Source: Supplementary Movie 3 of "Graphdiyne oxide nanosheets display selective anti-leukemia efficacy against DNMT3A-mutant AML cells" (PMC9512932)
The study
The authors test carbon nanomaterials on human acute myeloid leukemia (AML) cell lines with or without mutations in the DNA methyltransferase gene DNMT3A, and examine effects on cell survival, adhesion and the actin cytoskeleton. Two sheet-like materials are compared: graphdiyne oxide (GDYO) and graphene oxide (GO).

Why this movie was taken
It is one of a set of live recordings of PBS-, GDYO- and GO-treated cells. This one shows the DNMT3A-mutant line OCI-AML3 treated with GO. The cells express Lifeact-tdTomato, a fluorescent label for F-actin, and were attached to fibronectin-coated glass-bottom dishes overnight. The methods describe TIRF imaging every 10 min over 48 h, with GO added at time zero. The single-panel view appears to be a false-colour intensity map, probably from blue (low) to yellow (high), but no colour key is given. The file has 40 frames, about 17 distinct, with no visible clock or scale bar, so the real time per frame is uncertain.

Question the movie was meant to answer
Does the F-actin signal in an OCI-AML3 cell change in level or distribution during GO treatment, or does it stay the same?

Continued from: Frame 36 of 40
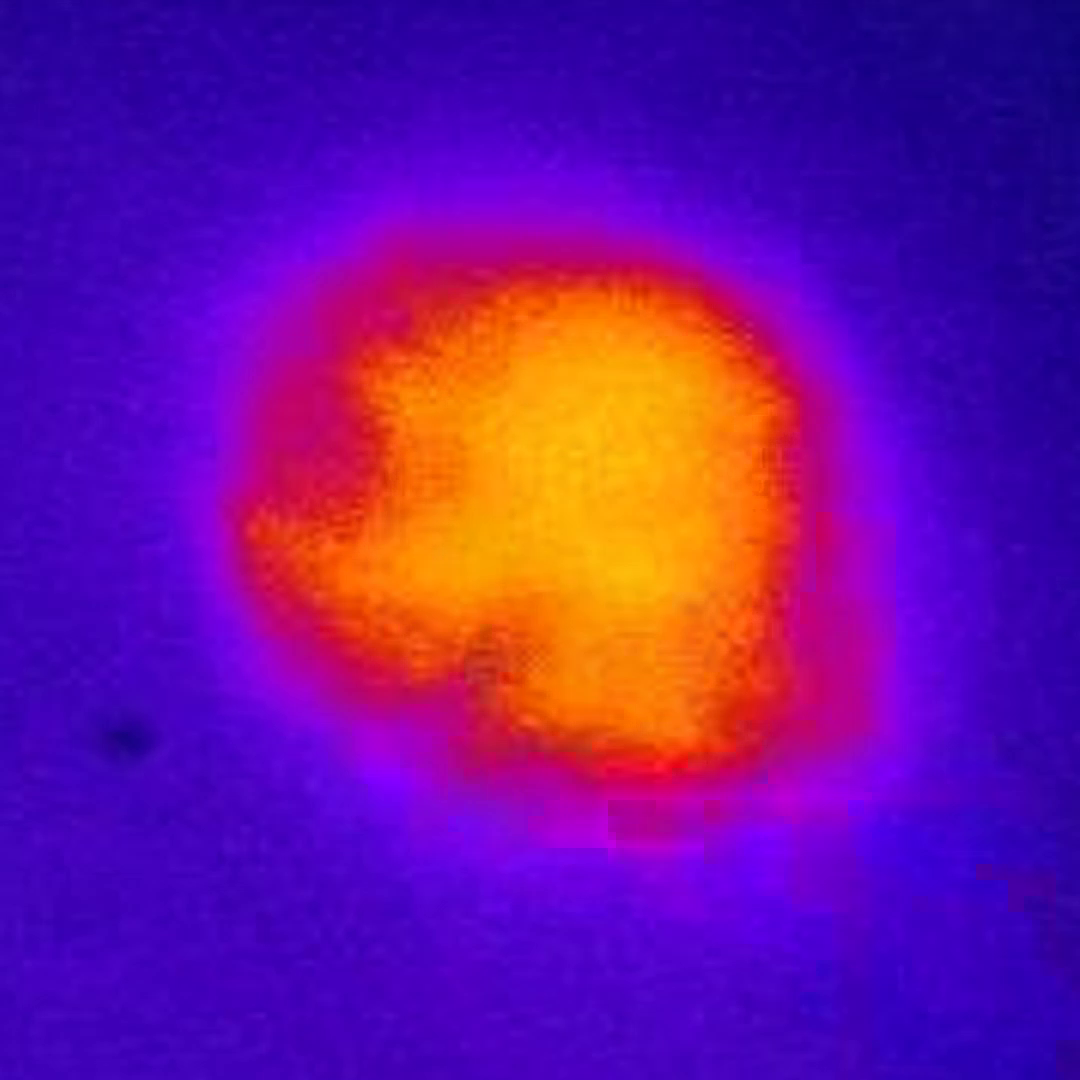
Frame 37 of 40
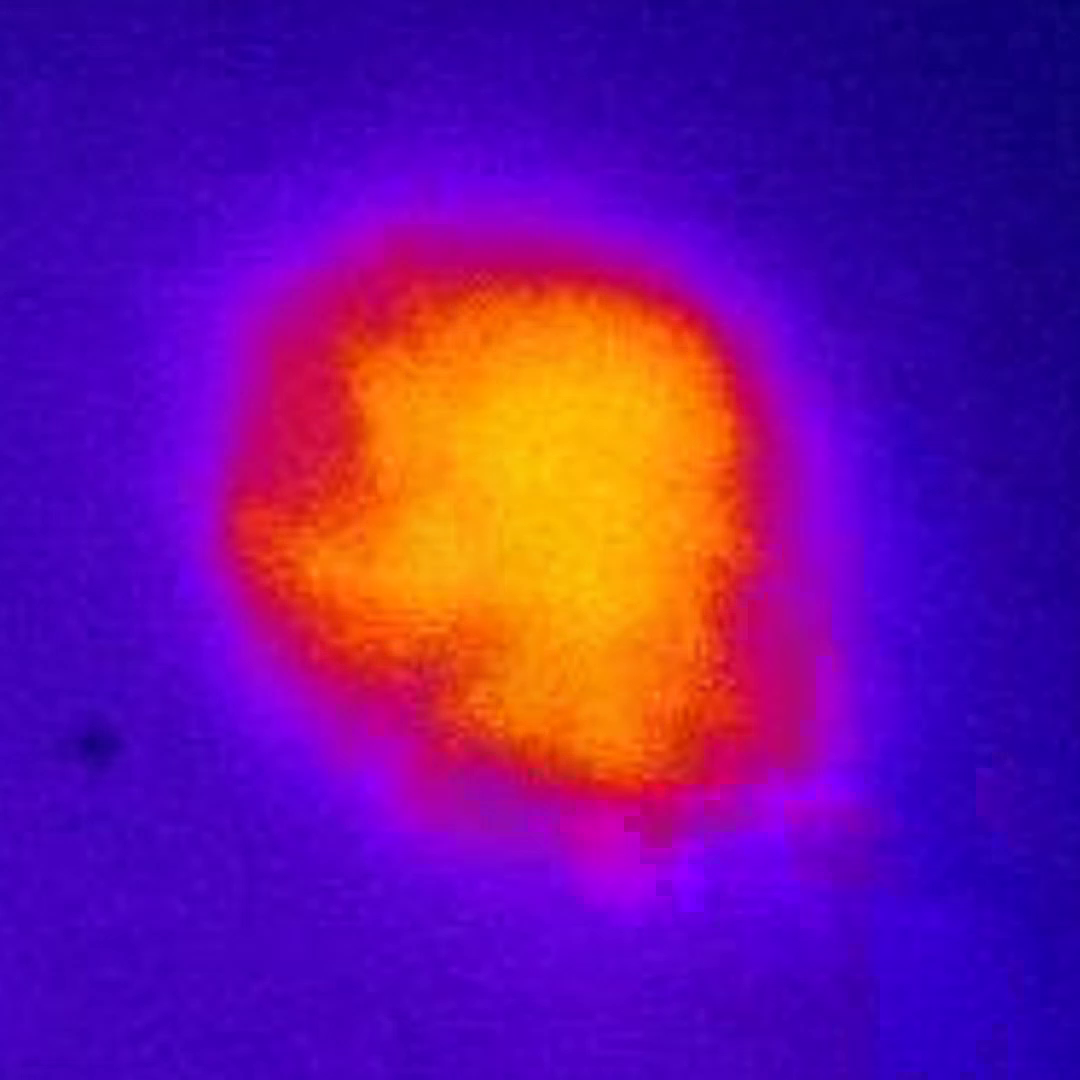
The leukemia cell narrows slightly soon after re-expanding, while its F-actin signal stays steady. Much of its displacement is drift shared with the speck, but relative to that drift the margin opposite the lobe and the lobe tip both move inward, by similar amounts. The lower end of the Lifeact-rich area extends a little and tapers, so the cell becomes narrower and slightly longer. Actomyosin contraction across the cell, with the cortex bulging or protruding at that end, could do this; tilt remains possible.

The skirt's corner also shifts inward, as it did in the earlier contraction, so it does not look firmly held to fibronectin, although blocky compression blurs it. The Lifeact peak is slightly brighter and more central, perhaps because narrowing thickens the cell or packs the filaments more densely. This narrowing comes without dimming, but it shrinks the footprint by only a few percent, far less than the earlier contraction, so the two are not directly comparable.

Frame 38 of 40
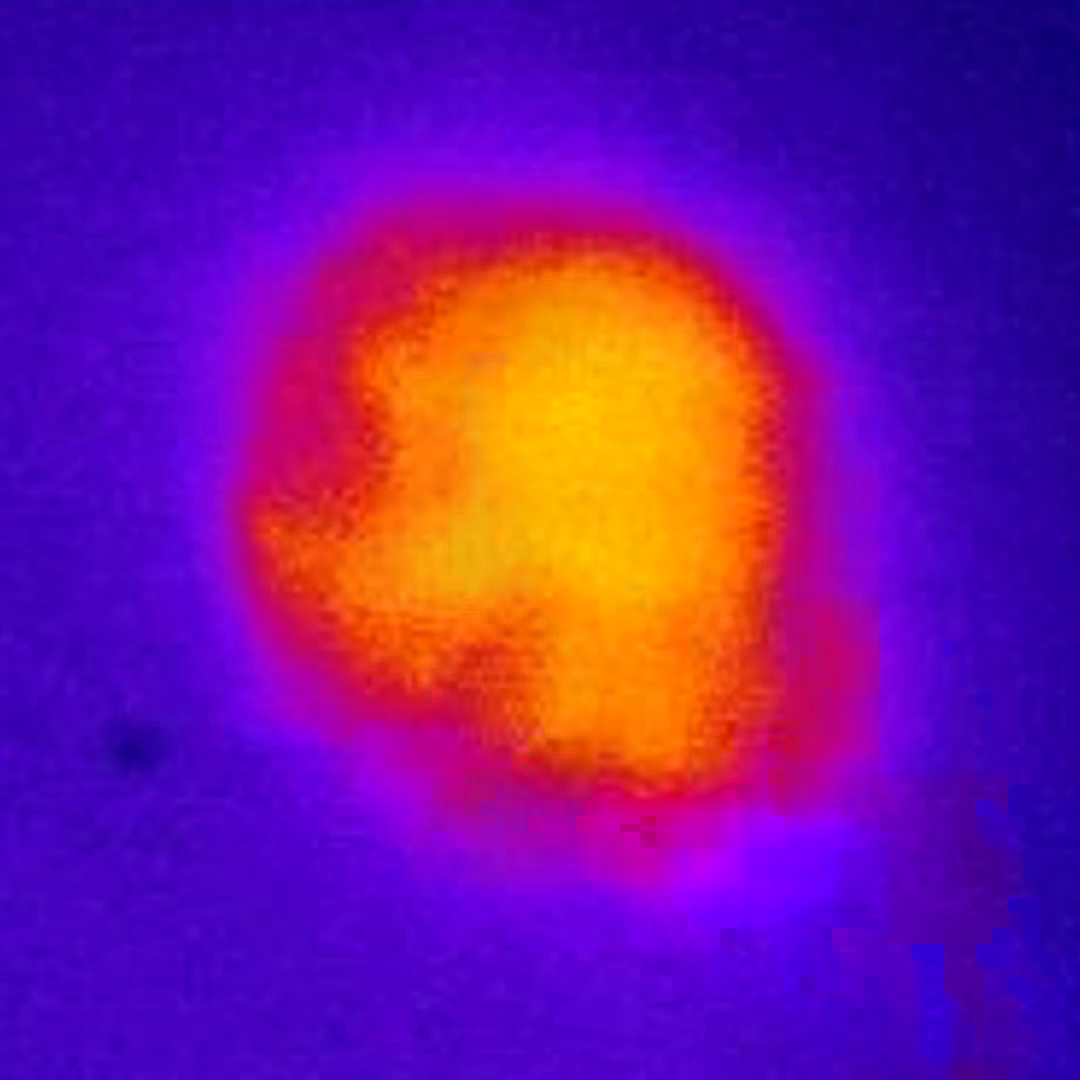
The leukemia cell lengthens again, pushing out at the upper end, opposite the tapered one. There the Lifeact-rich zone and its dim rim both advance, while the neighbouring speck shifts almost only sideways and the tapered end holds its position. The cell has therefore extended at one end rather than drifted as a whole. Actin assembly against the membrane there could drive this, or cortical tension elsewhere could squeeze the cell body toward that end; tilt remains possible.

The lobe side trails the drift, so relative to the speck it moves outward about as far as it had just drawn in, whereas the margin opposite the lobe mostly follows the drift. The dim outline thus regains its earlier width, while the Lifeact-rich zone stays somewhat narrower. The footprint grows by more than a tenth, to slightly more than at baseline.

F-actin signal stays strong, and its brightest area broadens toward the advancing end, although the cleft below the lobe cuts somewhat deeper. Total signal rises as the cell spreads, which argues against progressive actin loss in this step, but the peak remains below baseline. The blocky patches beyond the skirt's corner look like compression, not protrusions.

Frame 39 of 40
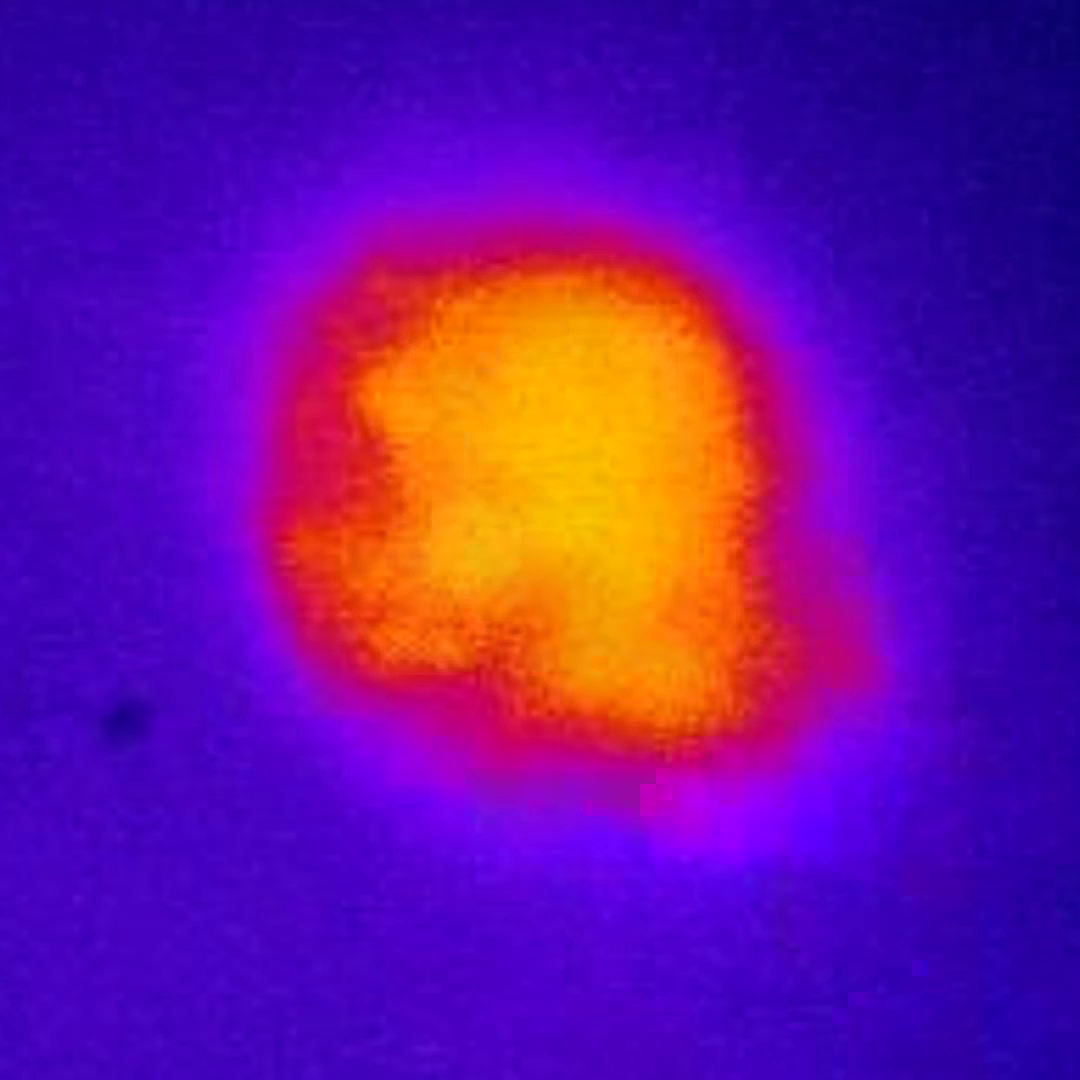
The leukemia cell contracts again and undoes the lengthening at its upper end. That end moves inward against the drift shown by the speck, in both its Lifeact-rich edge and its dim rim, so it has probably pulled back rather than just faded. The lobe tip also retracts and dims, while the lower, tapered end draws in less. Raised myosin II tension in the cortex, with weaker protrusion at the upper end and lobe, would explain this; a change in tilt or height could contribute.

The skirt's corner does not follow, and the margin above it now slopes out to a point. This partly revives the idea of a local hold on fibronectin there, although compression blurred that corner in the previous frame.

F-actin signal stays almost unchanged at its peak, and the dim notch above the lobe brightens slightly, although the footprint shrinks nearly as much as in the earlier contraction that dimmed the whole cell. Total signal falls roughly in step with area, so the cell does not become brighter as it draws in. Some F-actin may have been lost at the retracting edges or moved out of the focal plane, but the remaining network shows no general dimming under GO.

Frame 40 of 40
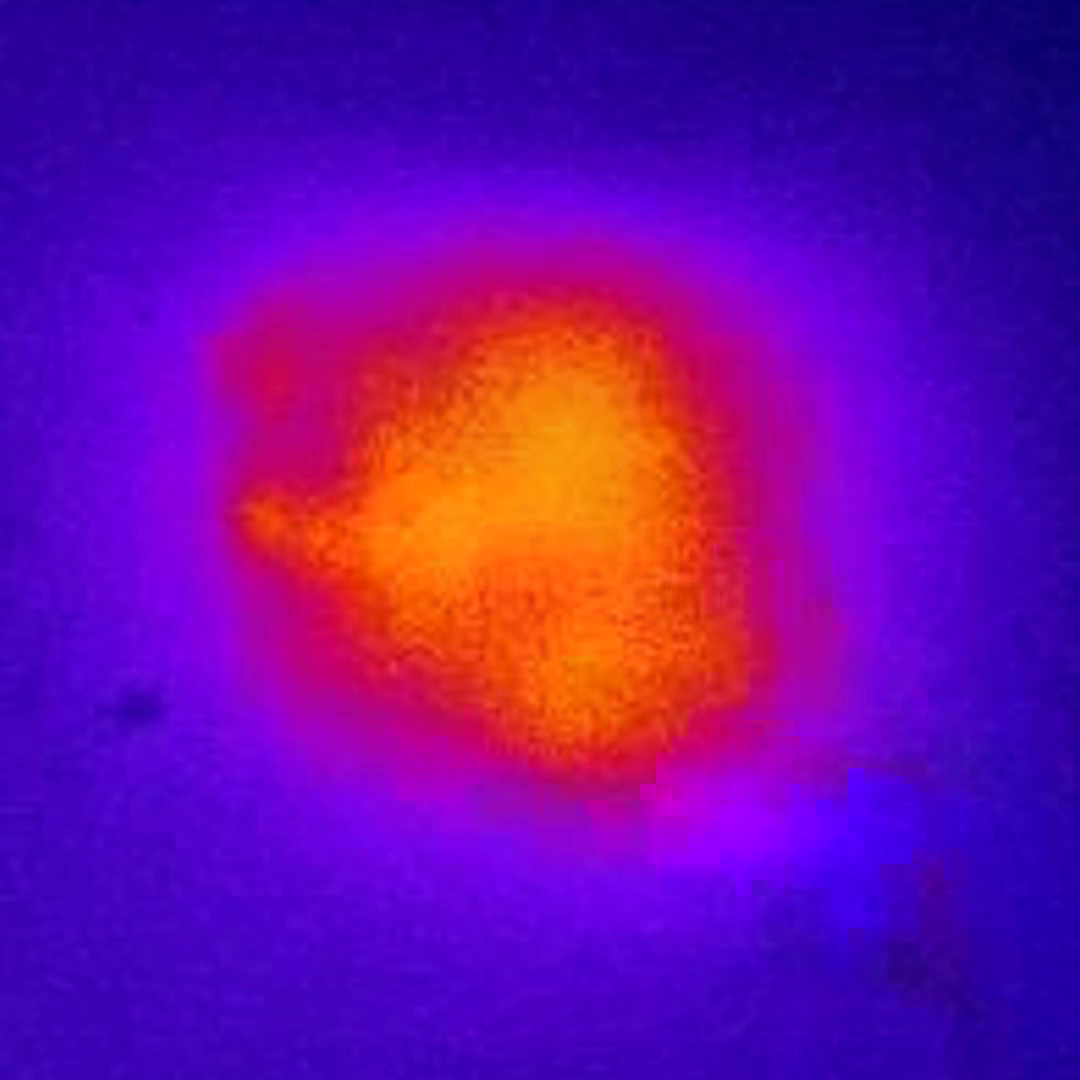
The leukemia cell shifts toward its lobed side in this last step as its Lifeact-rich core shrinks and dims. The core fades most clearly at the upper end and the margin opposite the lobe, while the lobe extends against the speck's drift into a narrow point. The dim margin on the lobe side also moves outward, making a new corner above the lobe, and the lower margin advances with it. Actin-driven protrusion on those sides, with contraction or thinning of the core, could explain this.

The haze widens as the peak falls, the cell's edge becomes less sharp, and the speck looks fainter and more smeared. Focus has therefore probably shifted, or the cell has lifted or changed height, which could account for much of the dimming; filament loss is not established. The skirt's older corner now fades and draws inward, which again weakens the idea of a firm hold on fibronectin there.

The cell ends with its peak about a quarter below baseline on the display scale and a much smaller actin-rich core, but intact, without visible blebbing and still changing shape. The earlier dip recovered only partly; whether this one would cannot be judged. Under GO, this one cell shows fluctuating actin on a gradual decline in peak signal, not collapse.

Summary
The OCI-AML3 cell holds its shape through a balance between actin assembly, which pushes the membrane out, myosin II tension, which draws it in, and integrin grip on fibronectin. Only F-actin was labelled, so the roles of myosin and adhesion are inferred. The first 25 frames contain only two distinct images; from these to frame 26 the cell keeps a compact body, an off-centre Lifeact-rich zone and one lobe beside a notch, with small edge adjustments. It draws in slightly by frame 30, leans toward the lobe by 32, and contracts and dims by 33. By frame 36 it has re-expanded, with only partial recovery of its peak signal. It narrows slightly at 37, lengthens and spreads at 38 and contracts at 39. At frame 40 the actin-rich core shrinks and dims while the lobe extends to a narrow point. The cell stays intact without visible blebbing. Real times are unknown, and repeated frames mean that frame spacing cannot give rates.

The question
The F-actin signal changes in both level and distribution, but does not collapse under GO. Beneath the fluctuations its peak declines: it falls from frame 26 to 33, recovers only to about 13% below baseline by 38, and ends about 24% below on the display scale. Footprint and total signal recover better, coming close to baseline at 38. Focus or cell height probably explains part of the last drop, since the edge blurs and the haze widens. In the companion movies, the GDYO-treated OCI-AML3 cell loses about two thirds of its peak above background and does not recover, whereas the PBS-treated one keeps its peak and spreads. A PBS-treated HL-60 cell, however, dims by about a quarter at its peak, much like this cell. The decline under GO is thus within what an untreated cell can show, and one cell per condition cannot assign it to GO.

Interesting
First, the cell keeps its lobe on the same side throughout, despite repeated edge movement. This could mark a stable polarity axis or adhesion, or the shape of the nucleus excluding actin. I am confident it persists, but unsure why. Imaging paxillin, a uropod marker and DNA alongside Lifeact would separate these.

Second, the cell contracts by a similar area at frames 33 and 39, yet its peak dims only at 33. Contraction and F-actin level may therefore be separable, although focus could account for the dimming; confidence is low to moderate. Confocal stacks with a volume dye and a myosin II reporter, with and without blebbistatin, would test it.

Third, the cell extends the lobe to a point at frame 40 as its core dims, perhaps by shifting actin toward a protrusion, or by flattening or lifting out of focus. Confidence is low, because this is the last frame and it is less sharp. Longer recordings with photoactivatable actin and an Arp2/3 inhibitor, in many GO- and PBS-treated cells, would test this and any link to GO.

